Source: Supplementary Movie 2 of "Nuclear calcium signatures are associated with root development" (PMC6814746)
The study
The authors image calcium in the root tips of living Arabidopsis thaliana seedlings, and ask whether the ion channel DMI1, known from root symbiosis in legumes, has a role in calcium signalling and primary root growth outside symbiosis.

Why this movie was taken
It is part of the basic description of calcium in root meristem cells. The seedling expresses a dual sensor: R-GECO1.2 in the nucleus (red) and G-GECO1.2 in the cytosol (green). Each gets brighter when calcium rises in its compartment. The text indicates a wild-type, 5-day-old seedling, mounted in growth medium under a coverslip, with no added stimulus described. It is a single panel with both channels overlaid. The clock printed in the frames runs from 1 to 127 s over 64 frames, about 2 s apart. No scale bar is visible in the frames supplied.

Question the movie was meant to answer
Does calcium change in the nucleus, the cytosol, both or neither in root meristem cells, and with what timing in each compartment?

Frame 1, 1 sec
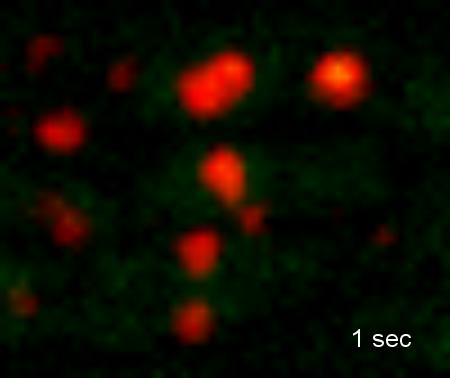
Cells of the Arabidopsis root meristem divide and supply new tissue for root growth, and each holds two compartments that can carry separate calcium signals. Free calcium is normally kept very low by pumps and exchangers, and a signal begins when channels let it in from the wall space or from internal stores. The nuclear envelope, continuous with the ER, is one such store. In legume symbiosis, DMI1 acts at this envelope, where it is needed for nuclear calcium oscillations. Nuclear pores could also let calcium pass between the compartments, so timing matters: if one compartment rises first or alone, that points to where release occurs. Here R-GECO1.2 reports the nucleus and G-GECO1.2 the cytosol, with no stimulus described.

At the start, about a dozen nuclei are visible through R-GECO1.2, some strong and some barely detectable, while G-GECO1.2 is dim and patchy throughout the cytosol, consistent with resting calcium there. The brighter nuclei could be holding more calcium, but neither sensor is ratiometric, so sensor amount and focal depth could equally explain the differences. The two touching nuclei near the brightest one may be neighbours overlapping in depth. Only change within each cell over the coming seconds can reveal a signal.

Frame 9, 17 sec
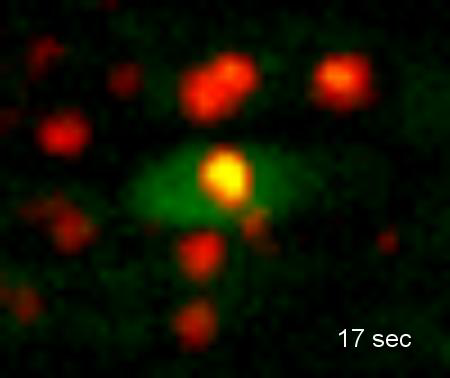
A single meristem cell has begun a calcium rise in both compartments with no stimulus described, while the cells around it stay near rest. Its cytosol starts to brighten faintly by 3 to 7 s, clearest on one side of the nucleus, as the nuclear signal edges upward. Both then climb much faster between 11 and 15 s, and by 17 s G-GECO1.2 outlines the cytosol on both sides of a very bright nucleus.

The slow start followed by a steep climb probably means calcium entry is reinforcing itself, for example by opening more channels. The two rises are too close to order by eye, so one source feeding both compartments through nuclear pores, or coordinated release on both sides of the envelope, remain possible. The overlay may also add some cytosolic light to the nuclear signal. Plasmodesmata normally link such cells, yet no neighbour has followed, so the signal is so far confined to this cell.

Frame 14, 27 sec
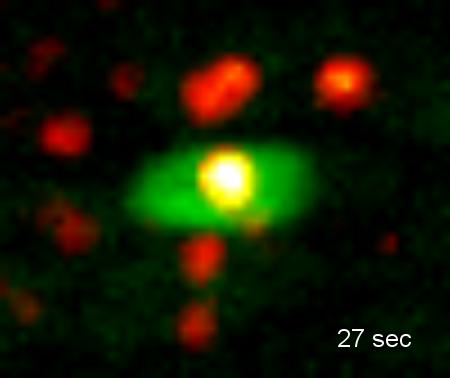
The same meristem cell pauses for about 4 s, then enters a second, stronger calcium rise in both compartments. From 17 to 21 s G-GECO1.2 in the cytosol barely changes and R-GECO1.2 in the nucleus holds or dips slightly. Both brighten again by 23 s and climb steeply to 27 s, when the cytosol is bright to both ends of the cell. The pause was not sensor saturation, since both reporters went on to brighten further. Calcium removal probably balanced entry briefly before more channels opened, so the earlier idea of a single self-reinforcing climb needs revising to a rise in steps.

Pausing and resuming within about one frame of each other suggests the compartments are tightly coupled, but still does not show which leads. The nuclear centre is now near the top of the display range, which could hide its peak. Neighbouring nuclei show no matching rise, so the signal remains confined to this cell.

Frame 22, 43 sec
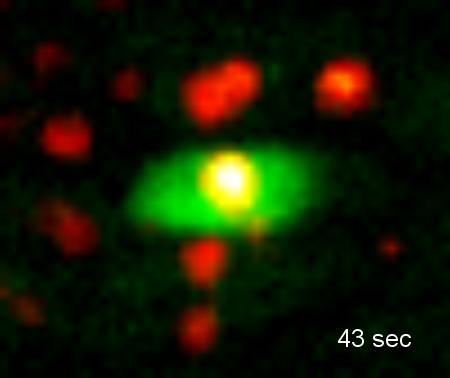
The meristem cell now holds high calcium in both compartments, with entry and removal roughly in balance. The steep climb ends by about 29 to 33 s. G-GECO1.2 then creeps up slightly in the cytosol to about 37 s and stays high to 43 s, a little above its 27 s level. In the nucleus, the brightest R-GECO1.2 region expands until about 33 to 37 s and then shrinks modestly by 41 to 43 s. Sustained brightness for some 14 s probably means calcium is still entering while pumps remove it. Slow release of calcium by the sensor is an unlikely reason, because in vitro the parent sensor R-GECO1 loses its signal with a half-time of about 0.1 s [PMC3586699].

The nucleus may therefore be starting to recover before the cytosol, for instance if release at the nuclear envelope is closing while another source keeps supplying the cytosol. The difference is small and the nuclear centre is near the display limit, so this needs a clearer decline to confirm. Neighbouring nuclei remain steady, so even a prolonged rise here has not visibly recruited them.

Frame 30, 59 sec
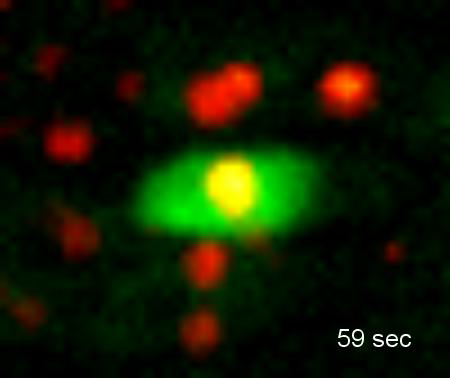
The meristem cell is now clearing calcium from its nucleus, while its cytosol stays on plateau. R-GECO1.2 falls throughout this interval: the most intense nuclear core shrinks and fades through 49 to 53 s and is almost gone by 57 to 59 s, although the nucleus is still far above its starting level. G-GECO1.2 shows no measurable overall decline in the cytosol over the same 16 s. Most neighbouring nuclei lose only a few per cent, so bleaching or a general focus change is unlikely to explain the nuclear fall.

This strengthens the earlier hint that nuclear recovery begins first. The decline is much slower than the climb, as expected if release channels have largely closed and pumps are gradually returning calcium to the ER and nuclear envelope. Continued entry across the plasma membrane could be sustaining the cytosol, but that is a guess; a cytosolic reporter closer to saturation could produce the same lag by hiding an early fall. No neighbour has joined in.

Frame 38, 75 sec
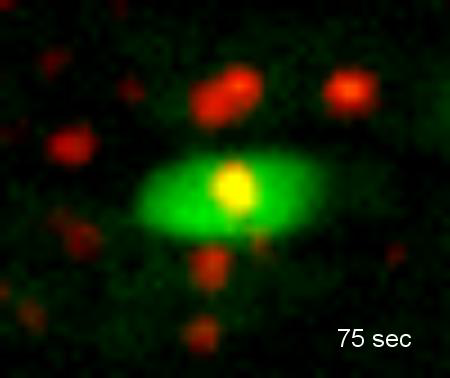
The meristem cell continues to clear calcium slowly, and its two compartments remain out of step. The last of the most intense R-GECO1.2 core disappears from its nucleus by about 65 s, and the bright nuclear area then contracts gradually to 75 s. G-GECO1.2 dims only a little, by about 4%, and still fills the cytosol from end to end. No second release interrupts the decline, so removal now probably exceeds any remaining entry in the nucleus, while the cytosol stays closer to balance.

Neighbouring nuclei also begin to dim in this interval, by about a tenth on average and more in the faint ones. Having held steady for the first 55 s or so, they are probably sliding out of focus rather than simply bleaching, and this could account for part of the nuclear fall from now on. The nuclear decline that started earlier is not affected. The lag in the cytosol therefore stands, although a nearly saturated G-GECO1.2 could exaggerate it. No neighbour shows a clear rise almost a minute after the steep climb, so the strong signal still appears restricted to one cell, despite the plasmodesmata that probably connect it to others.

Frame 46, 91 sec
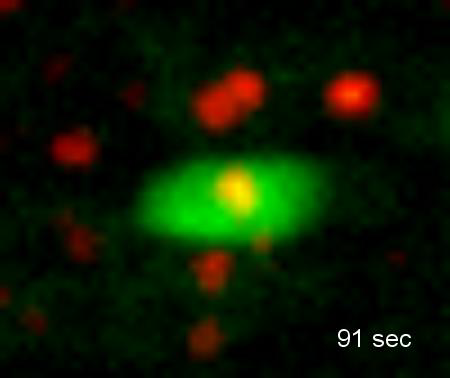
The meristem cell keeps lowering calcium in its nucleus, while its cytosol stays close to plateau about a minute after the climb ended. R-GECO1.2 loses its brightest area gradually, most clearly from about 85 s, leaving a smaller, weaker core by 89 to 91 s. G-GECO1.2 dims by only about 4% and still fills the cell from end to end.

Neighbouring nuclei fade too, by roughly a tenth on average over these 16 s, so drift out of focus probably contributes, but the bright area of the active nucleus shrinks more, by about a third. Slow calcium release by the sensors is not a good explanation for the lag: in vitro the parent R-GECO1 and a related green sensor, GCaMP5G, decay with half-times of about 0.1 and 0.3 s [PMC3586699]. Saturation of the cytosolic reporter or display limits could still exaggerate it.

The divergence suggests that, despite the nuclear pores, clearance or remaining release differs between the compartments. Probably release into the nucleus has declined more than the supply to the cytosol, though the source is not visible. No second rise occurs, and no neighbour joins in.

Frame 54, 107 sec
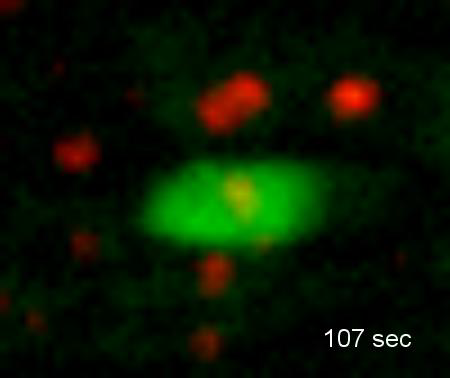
The meristem cell has cleared much of the remaining calcium from its nucleus, and its cytosol is now leaving the plateau too. R-GECO1.2 falls steadily from 93 s and more steeply near the end. The nucleus passes below its own brightness at 1 s at about 95 to 99 s, and by 107 s it is only a dim patch, fainter than the brightest resting neighbours. G-GECO1.2 declines more modestly, most clearly from about 99 to 107 s, while still filling the cell from end to end.

Neighbouring nuclei have by now lost about 30% of their early brightness on average, some ten points of it in this interval, probably as the tissue drifts through focus. That is too little to explain most of the active nucleus's fall since 91 s, but enough that its level cannot be compared strictly with its starting rest.

The cytosolic plateau was therefore a slow start to recovery rather than a lasting steady state. Probably calcium supply to the cytosol is now weakening, so that pumps and exchangers at the plasma membrane, ER and vacuole gain the upper hand. The nucleus still leads recovery, supporting separate control of calcium removal or residual release. No neighbour has responded.

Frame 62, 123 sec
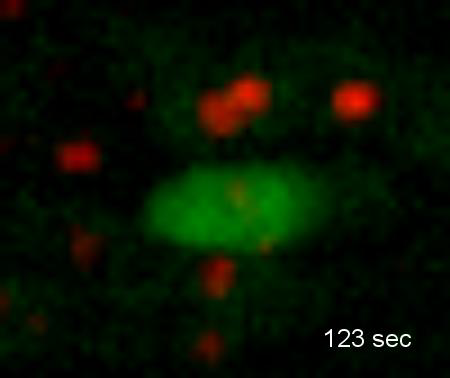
The meristem cell is now clearing calcium from its cytosol in earnest, while its nucleus has sunk well below the brightness it had at 1 s. G-GECO1.2 dims throughout the cell from 107 s, with the clearest loss between about 115 and 121 s. By 123 s it is at about half its plateau, but still well above the surrounding cells. R-GECO1.2 fades over the same period by about two thirds, to a faint, broken patch. Neighbouring nuclei lose only about a tenth on average meanwhile, so most of this fall belongs to the active cell, unless its nucleus is leaving the focal plane faster than theirs.

The faster late decline in the cytosol suggests that calcium supply has largely stopped and pumps and exchangers now dominate. It also fits G-GECO1.2 leaving its near-saturated range, so cytosolic calcium may already have been falling during the apparent plateau, and the lag behind the nucleus may be smaller than it looked. Both compartments rose almost together, yet the nuclear signal was over first, while the cytosol is still raised two minutes after onset. No neighbour has responded.

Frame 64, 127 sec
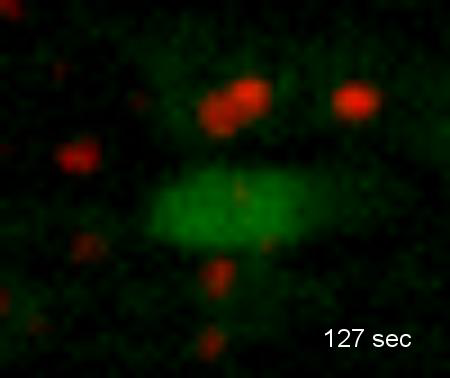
The meristem cell is still pumping calcium out of its cytosol when the recording ends, while its nucleus has almost vanished from R-GECO1.2, far below its level at 1 s. G-GECO1.2 dims at each step from 123 to 127 s along the whole cell; the thin ends, dimmest throughout, sink close to background, while the middle stays brighter than neighbouring cytosol. R-GECO1.2 shrinks to a faint trace. Neighbouring nuclei hardly change over these last 4 s, although they end the movie about a third dimmer than they began, and the faintest ones have lost half or more. Focus drift may therefore explain part of the disappearance, so it is not safe evidence that nuclear calcium undershot rest.

In this cell, then, calcium rose in both compartments almost together without a described stimulus, and fell earlier in the nucleus. The shared onset suggests a common trigger or rapid exchange through nuclear pores. The unequal recovery suggests partly separate release or removal, although saturation of the cytosolic sensor could exaggerate the lag. The cytosolic signal outlasts the movie, so its full duration is unknown. One wild-type cell cannot show whether DMI1 is involved, or whether this event is typical; its confinement suggests that little effective signal passed to neighbours.

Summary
Root meristem cells keep free calcium low. Channels in the plasma membrane, ER or nuclear envelope can let it in, and pumps and exchangers remove it. One cell here produced a single long calcium transient without a described stimulus. R-GECO1.2 in its nucleus and G-GECO1.2 in its cytosol began rising at about 3 to 7 s, climbed steeply from 11 s, paused at 17 to 21 s, then rose together again to 27 s. Entry and removal then roughly balanced. The nucleus declined from about 41 s, while the cytosol stayed near plateau until about 99 s, then fell clearly but remained raised at 127 s. No neighbour showed a comparable rise.

Neighbouring nuclei held steady for about 55 s, then dimmed by about a third on average by the end, and the faintest by half or more. Steady brightness followed by loss points to drift out of focus more than to bleaching. It cannot explain the start of the nuclear decline, which came earlier.

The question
Calcium changes in both compartments. They rise together within the roughly 2 s frame interval, both passing about half of their displayed rise at 21 to 23 s, so the movie cannot say which leads. In Medicago root hairs given Nod factor, the nucleus leads by a median of only 250 ms, which would be invisible here; in Arabidopsis elongation-zone cells the nucleus follows the cytosol by 2 to 3 s after salt and 20 to 30 s after cold [PMC5835324]. A cold-like delay is excluded in this cell. Recovery is clearly unequal on the display: the nucleus falls back through half at about 65 s, the cytosol at about 120 s.

The movie clearly answers whether both change, but only partly answers the timing. Display limits, saturation of the cytosolic sensor, focus drift and cytosolic light overlying the nucleus limit the comparison, and this is one event in one cell. Slow sensor release is unlikely to matter: in vitro, R-GECO1 responds to calcium loss in about 0.1 s [PMC3586699]. The movie identifies neither the calcium source nor a role for DMI1.

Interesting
Nuclear recovery begins almost a minute before the cytosol falls clearly. Release into the nucleus may close first, or a saturated G-GECO1.2 may hide an early cytosolic fall. I am confident that the nuclear signal falls first, less so of the true calcium lag. Swapping the two sensors between compartments and using a lower-affinity cytosolic sensor would test it. Other work links loss of DMI1 to longer nuclear calcium release in this tissue [PMC10112680], so the nuclear decline is the phase to compare in a mutant.

The rise occurs in two steps, with both compartments pausing together. This could reflect two sources or successive channel openings. I am fairly sure of the pause, unsure of the mechanism. Faster imaging of separate channels, with plasma membrane entry or store release blocked, would test it.

The transient stays in one cell, which fits the cell-autonomous nuclear spikes reported in growing wild-type roots [PMC10112680]. Plasmodesmata may restrict calcium, or neighbours may buffer it below a triggering threshold. Confinement is clear in this plane, but cells above and below are unseen. Volume imaging, a dye-movement test of plasmodesmata and altered callose levels would help.

The nucleus ends dimmer than it began. Focus drift is a plausible partial cause, since faint neighbours also lost much of their signal; a true undershoot or acidification remains possible. A calcium-insensitive nuclear reference would decide.

